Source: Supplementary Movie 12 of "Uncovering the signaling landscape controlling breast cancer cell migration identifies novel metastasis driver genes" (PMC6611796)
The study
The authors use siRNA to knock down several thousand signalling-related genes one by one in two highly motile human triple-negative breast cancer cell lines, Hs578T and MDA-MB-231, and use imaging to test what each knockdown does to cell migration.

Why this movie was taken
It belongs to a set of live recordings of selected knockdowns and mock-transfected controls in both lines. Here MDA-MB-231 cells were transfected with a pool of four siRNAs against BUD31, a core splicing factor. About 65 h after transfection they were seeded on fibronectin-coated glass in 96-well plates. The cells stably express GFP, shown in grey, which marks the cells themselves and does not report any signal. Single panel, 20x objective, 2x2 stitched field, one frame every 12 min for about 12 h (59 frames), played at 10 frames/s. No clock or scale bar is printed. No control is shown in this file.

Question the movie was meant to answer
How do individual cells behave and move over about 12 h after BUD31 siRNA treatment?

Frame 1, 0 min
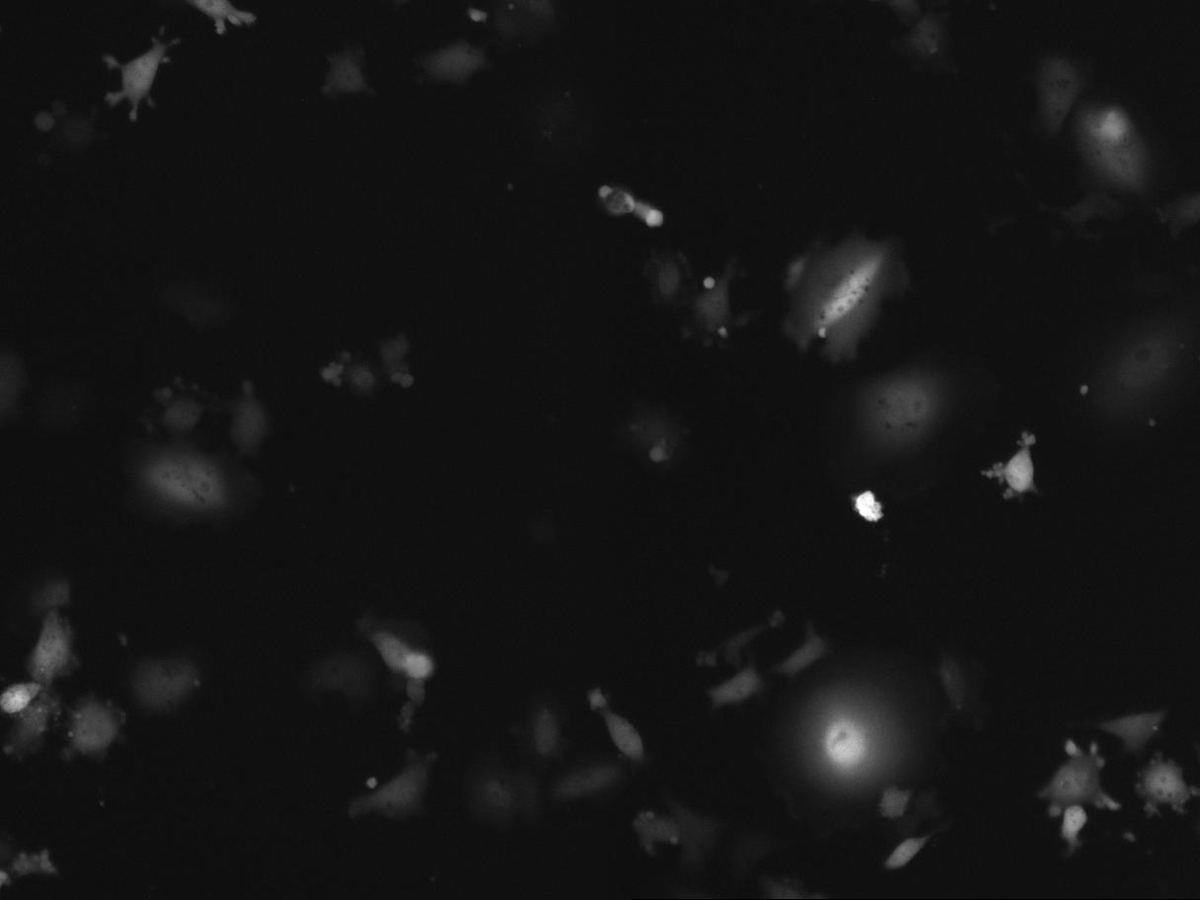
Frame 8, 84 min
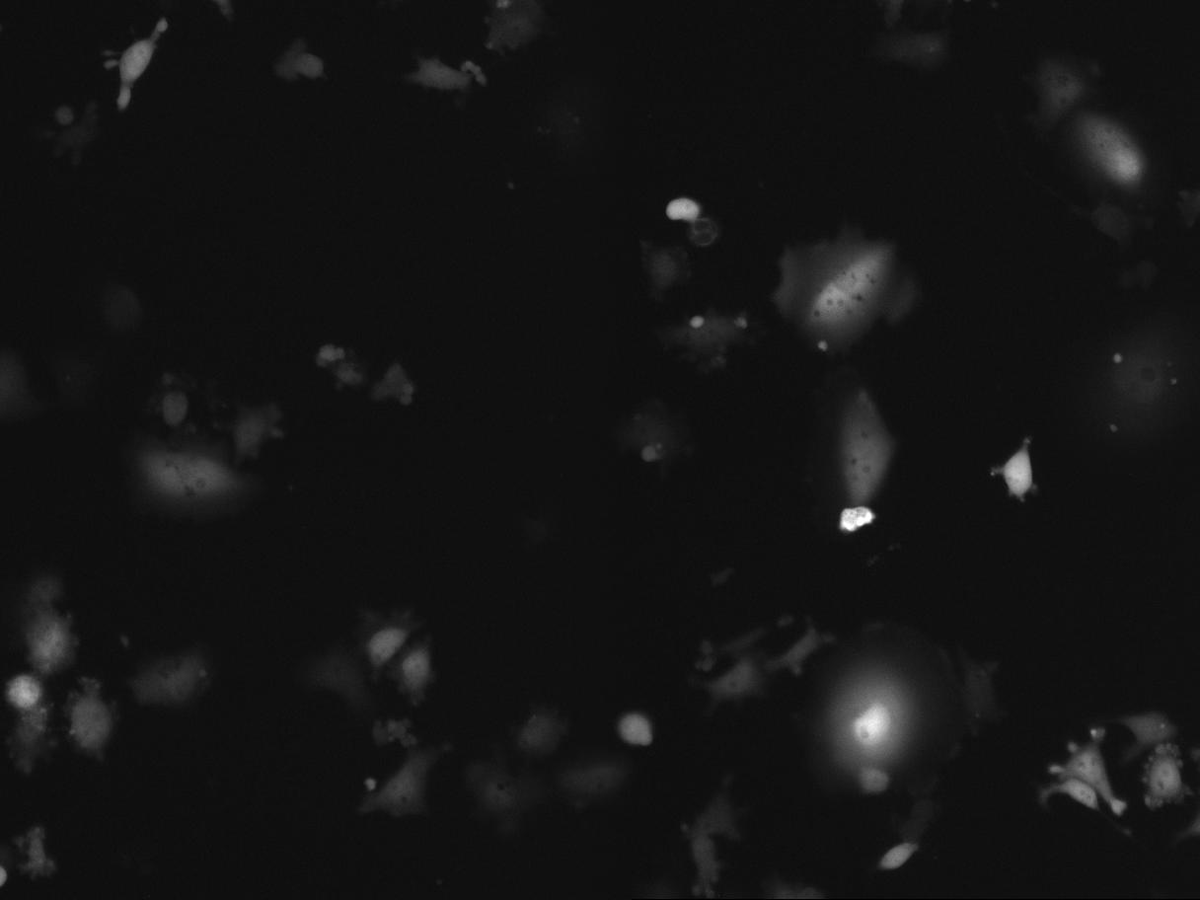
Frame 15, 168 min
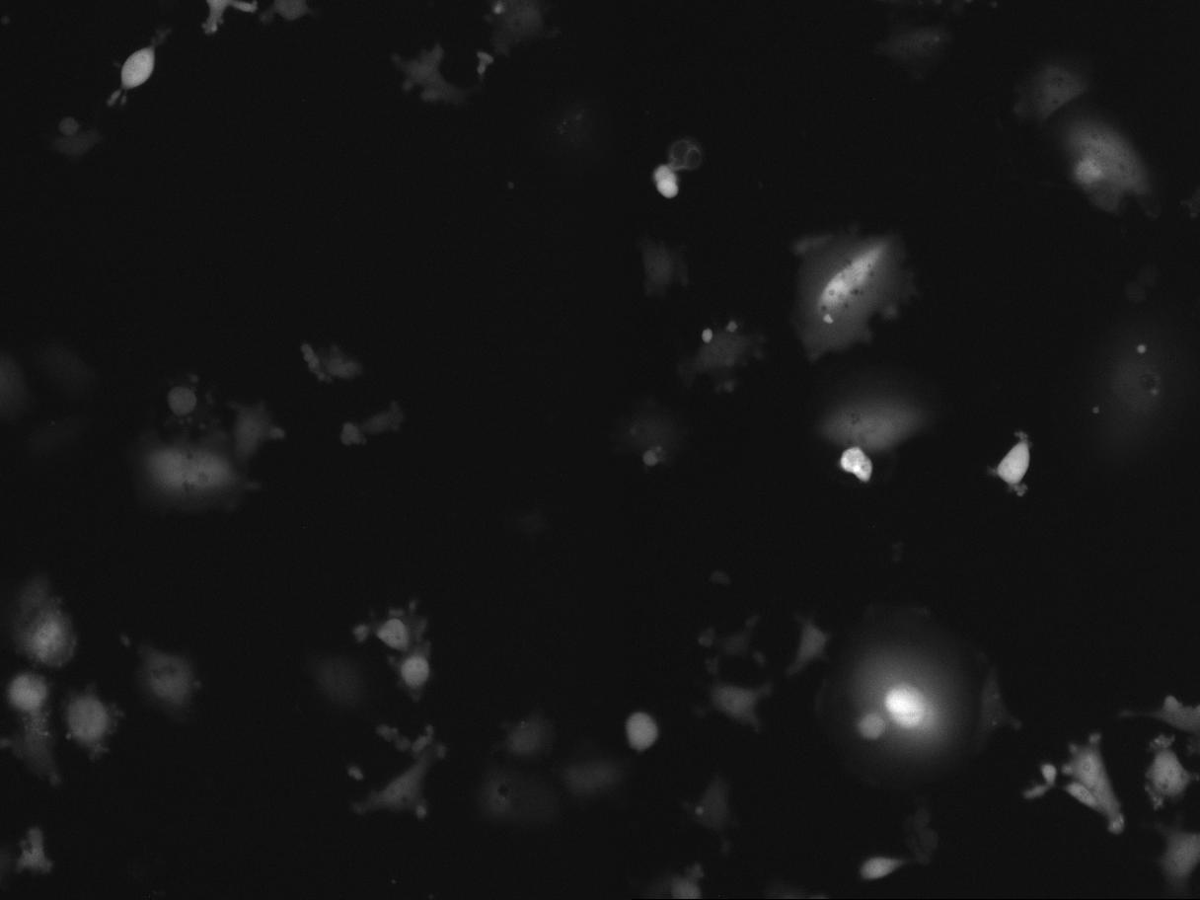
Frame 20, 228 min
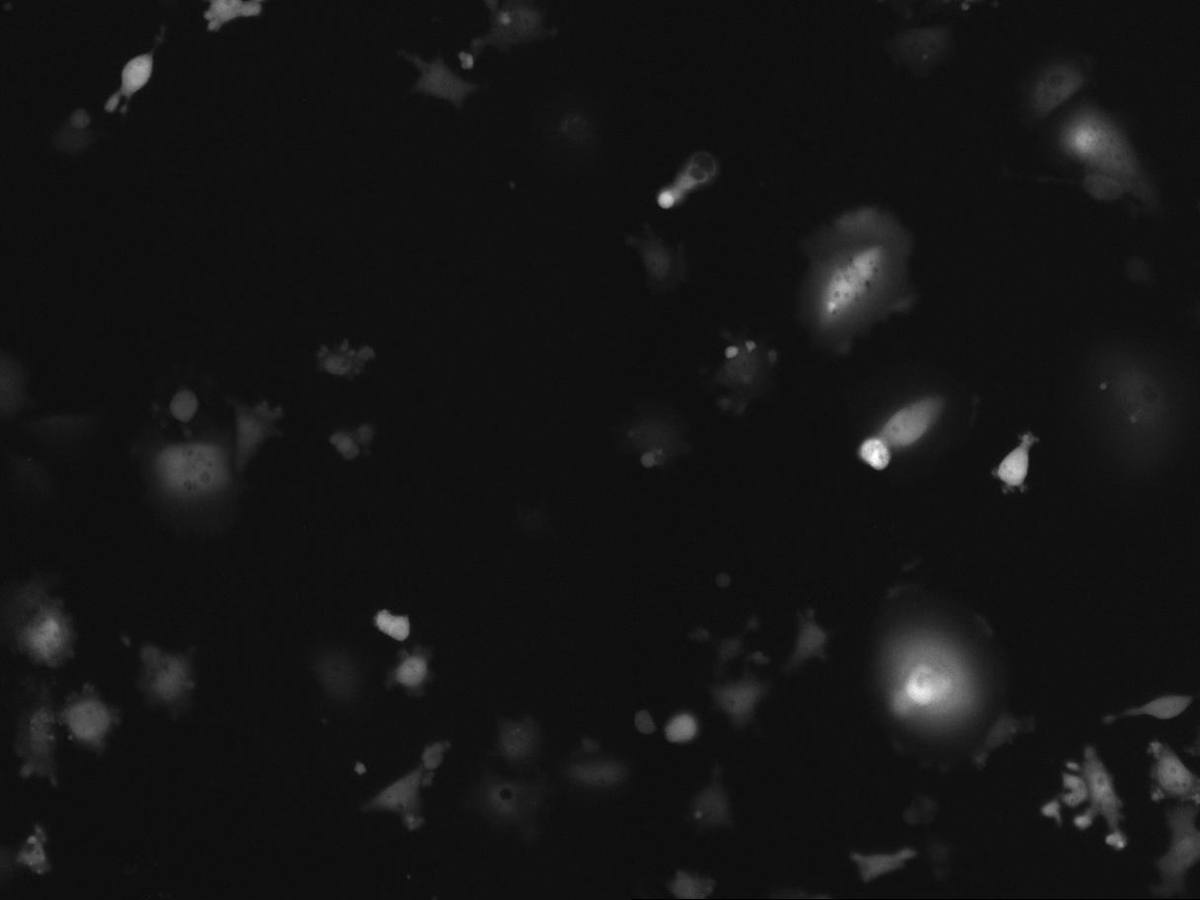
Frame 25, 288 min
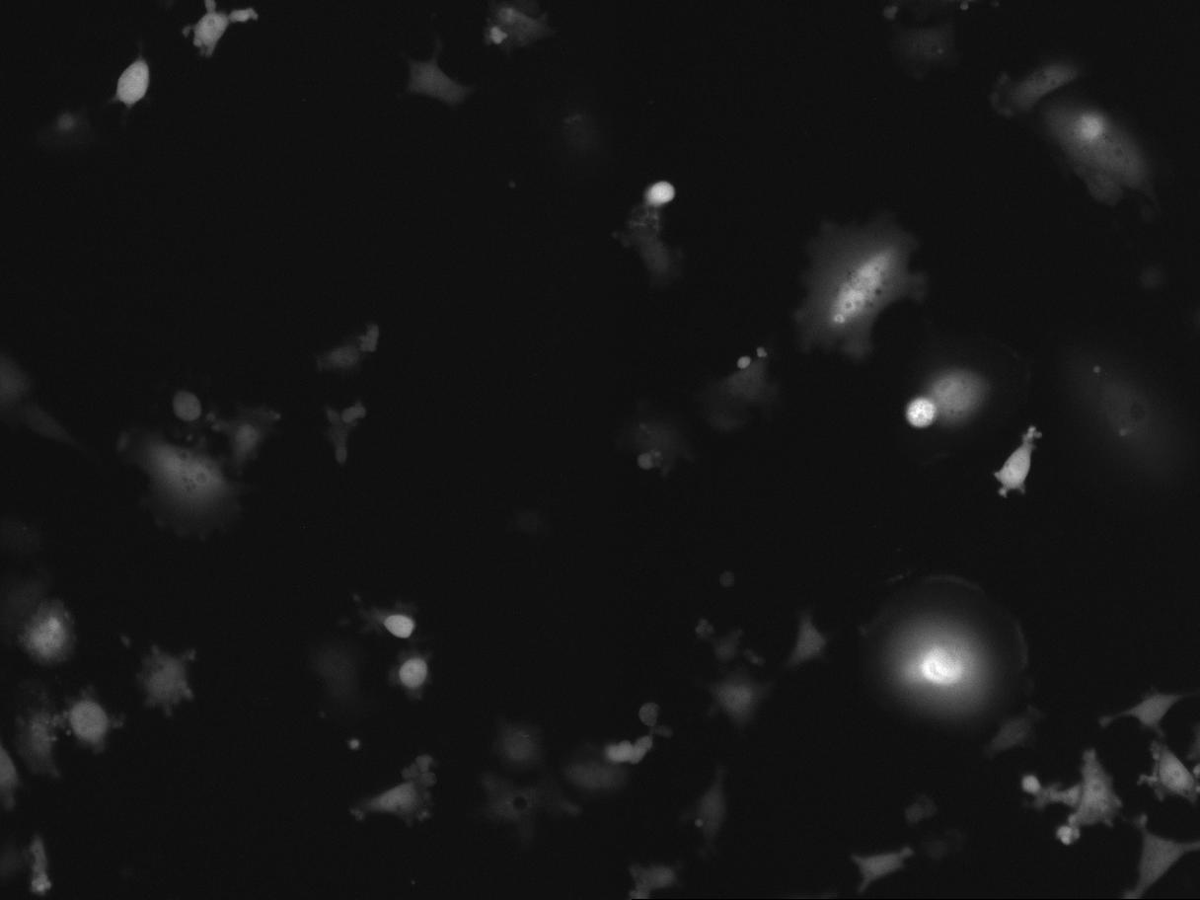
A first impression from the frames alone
A neighbour rounds up and is carried toward the largest cell's centre, then can no longer be distinguished: candidate cell-in-cell event. Seen: the small cell becomes smooth and round by 12 min and stays nearly still until about 48 min. It then moves steadily inward until it abuts the thick centre at about 192 min, appears only as a dim lobe at 216-228 min, and is not separately visible by 288 min or later. It moves over the substrate as well as relative to the host, so the host is not merely advancing over a stationary object. The host's centre shows ring and crescent patterns around 216-252 min. Established: rounding of the inner cell and a crescent-shaped host nucleus are features of entosis and related cell-in-cell structures. Inference: internalisation, or dorsal transport on rearward cortical flow followed by concealment in the glare of the centre. With the towed body and the upper-right sphere, this may be one of several such events in one sparse field.

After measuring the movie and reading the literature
A small round cell is carried onto a giant
In one movie, one small rounded cancer cell travels over about four hours from the edge of a giant neighbour to its centre and blurs into the glare; whether it rides on top of the giant or is swallowed cannot be told from these images.

The test that would settle this, depth or a second colour, does not exist for this movie. I therefore cannot say whether the small cell is swallowed.

What is seen is one cell in one movie. By 12 min a small knobbed cell at the lower edge of the largest cell is round. Its distance from the host's centre goes from 79 px in f3 to 21-22 px in f20-21, and its step exceeds the host's in 16 of 20 intervals. Debris and neighbours do not move with it. Tails and a point toward the host suggest that it is alive.

Several measurements go against the first description. The approach is not steady: the distance rises from 34 to 42 px between f14 and f16. At 288 min a side lobe is still measurable (0.38, baseline at most 0.16), and lobes return as late as f51. They also appear at other bearings, so they cannot be named as this cell. The host's crescents predate contact. The edge blurs from about 2 to 3.5 px on arrival, but without a control for the host's steep brightness gradient. GFP summation was too variable to test uptake.

Three of three other rounded bodies followed in this field lost their GFP, broke up or blebbed. That does not separate an outside cell from an inside one, because internalised cells usually die as well.

A similar approach and merger was found in 1 of 5 other movies, siBUD31 Hs578T. Mock MDA-MB-231 cells also ride on a large cell, and three movies were only sampled. No link to BUD31 can be claimed.

My preference is dorsal carriage and concealment (about 50%), then internalisation (about 30%), then a ventral position (about 12%). Dorsal position, rearward flow and weak adhesion are inferences. Fig. 6 shows lower LAMA5 and ITGA3 RNA after siBUD31, which is compatible with loose adhesion but tests nothing about this event.

The event was not found in the source paper's searched text, Figs 3 and 6, or the keyword-read supplements. The other figures and the supplementary images stay unopened because no calls remain. The nearest paper opened, PMC5505699, already proves entosis between adherent cells, including MCF7. What is left here is one unproven candidate of a known kind.

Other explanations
- Internalisation (entosis or engulfment), about 30%. For: live-looking rounded cell, point toward the core in f12, loss of outline, no recognisable exit by f59; deaths of other carried bodies fit entotic fates. Against: no vacuole seen; crescents present before arrival; a lobe persisting outside the core in f14-25.
- Ventral position under the host's lamella, about 12%. For: the host margin extends beyond the cell by f13. Against: apparent blur on arrival (same caveat).
- Fusion, death or dispersal of the small cell, together about 8%. For: other bodies die. Against: no sudden loss seen for this cell, but its fits stop at f21.
- Mitotic rounding as the cause of the round shape: untested. Against: tails, over 3 h round, no division seen. BUD31 is cited as a sororin-splicing factor.
- Stage drift: excluded.

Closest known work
Nearest: PMC5505699 (opened by keyword). Mitosis-driven entosis in adherent Cdc42-depleted 16HBE and MCF7, and constitutively in MCF7 and HCT116. Same: a rounded live cell meets an adherent neighbour. Differs: internalisation is proved there by confocal and CLEM, not here.
PMC3409234 (opened by keyword): LIP-expressing MDA-MB-468 cells engulf, and sometimes release, neighbours; two-colour imaging, forced LIP expression.
PMC9632905 (opened by keyword): senescent MCF-7 cells overtop and engulf neighbours; 3D and two-colour.
PMC7919097 (opened by keyword): cites BUD31 in sororin splicing.
PMC10787830 (abstract only): Rnd3 loss induces entosis independent of E-cadherin.
Left as new: only one unproven candidate in BUD31-siRNA MDA-MB-231 and one similar approach in Hs578T. My one search on splicing factors and entosis returned no such link.

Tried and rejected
- Host crescents as a sign of an inner cell: present before arrival.
- GFP summation as a test of uptake: too variable.
- Returning lobe as proof that the cell stays outside: other bearings also show excess.
- Sudden GFP loss of the towed body as proof of a body outside its host: not decisive.
- Edge blur as proof of height: no control for the host gradient.
- Blind event counts across movies and an automatic scan: not run.
- MDA-MB-231 entosis searches returned mostly unrelated papers.

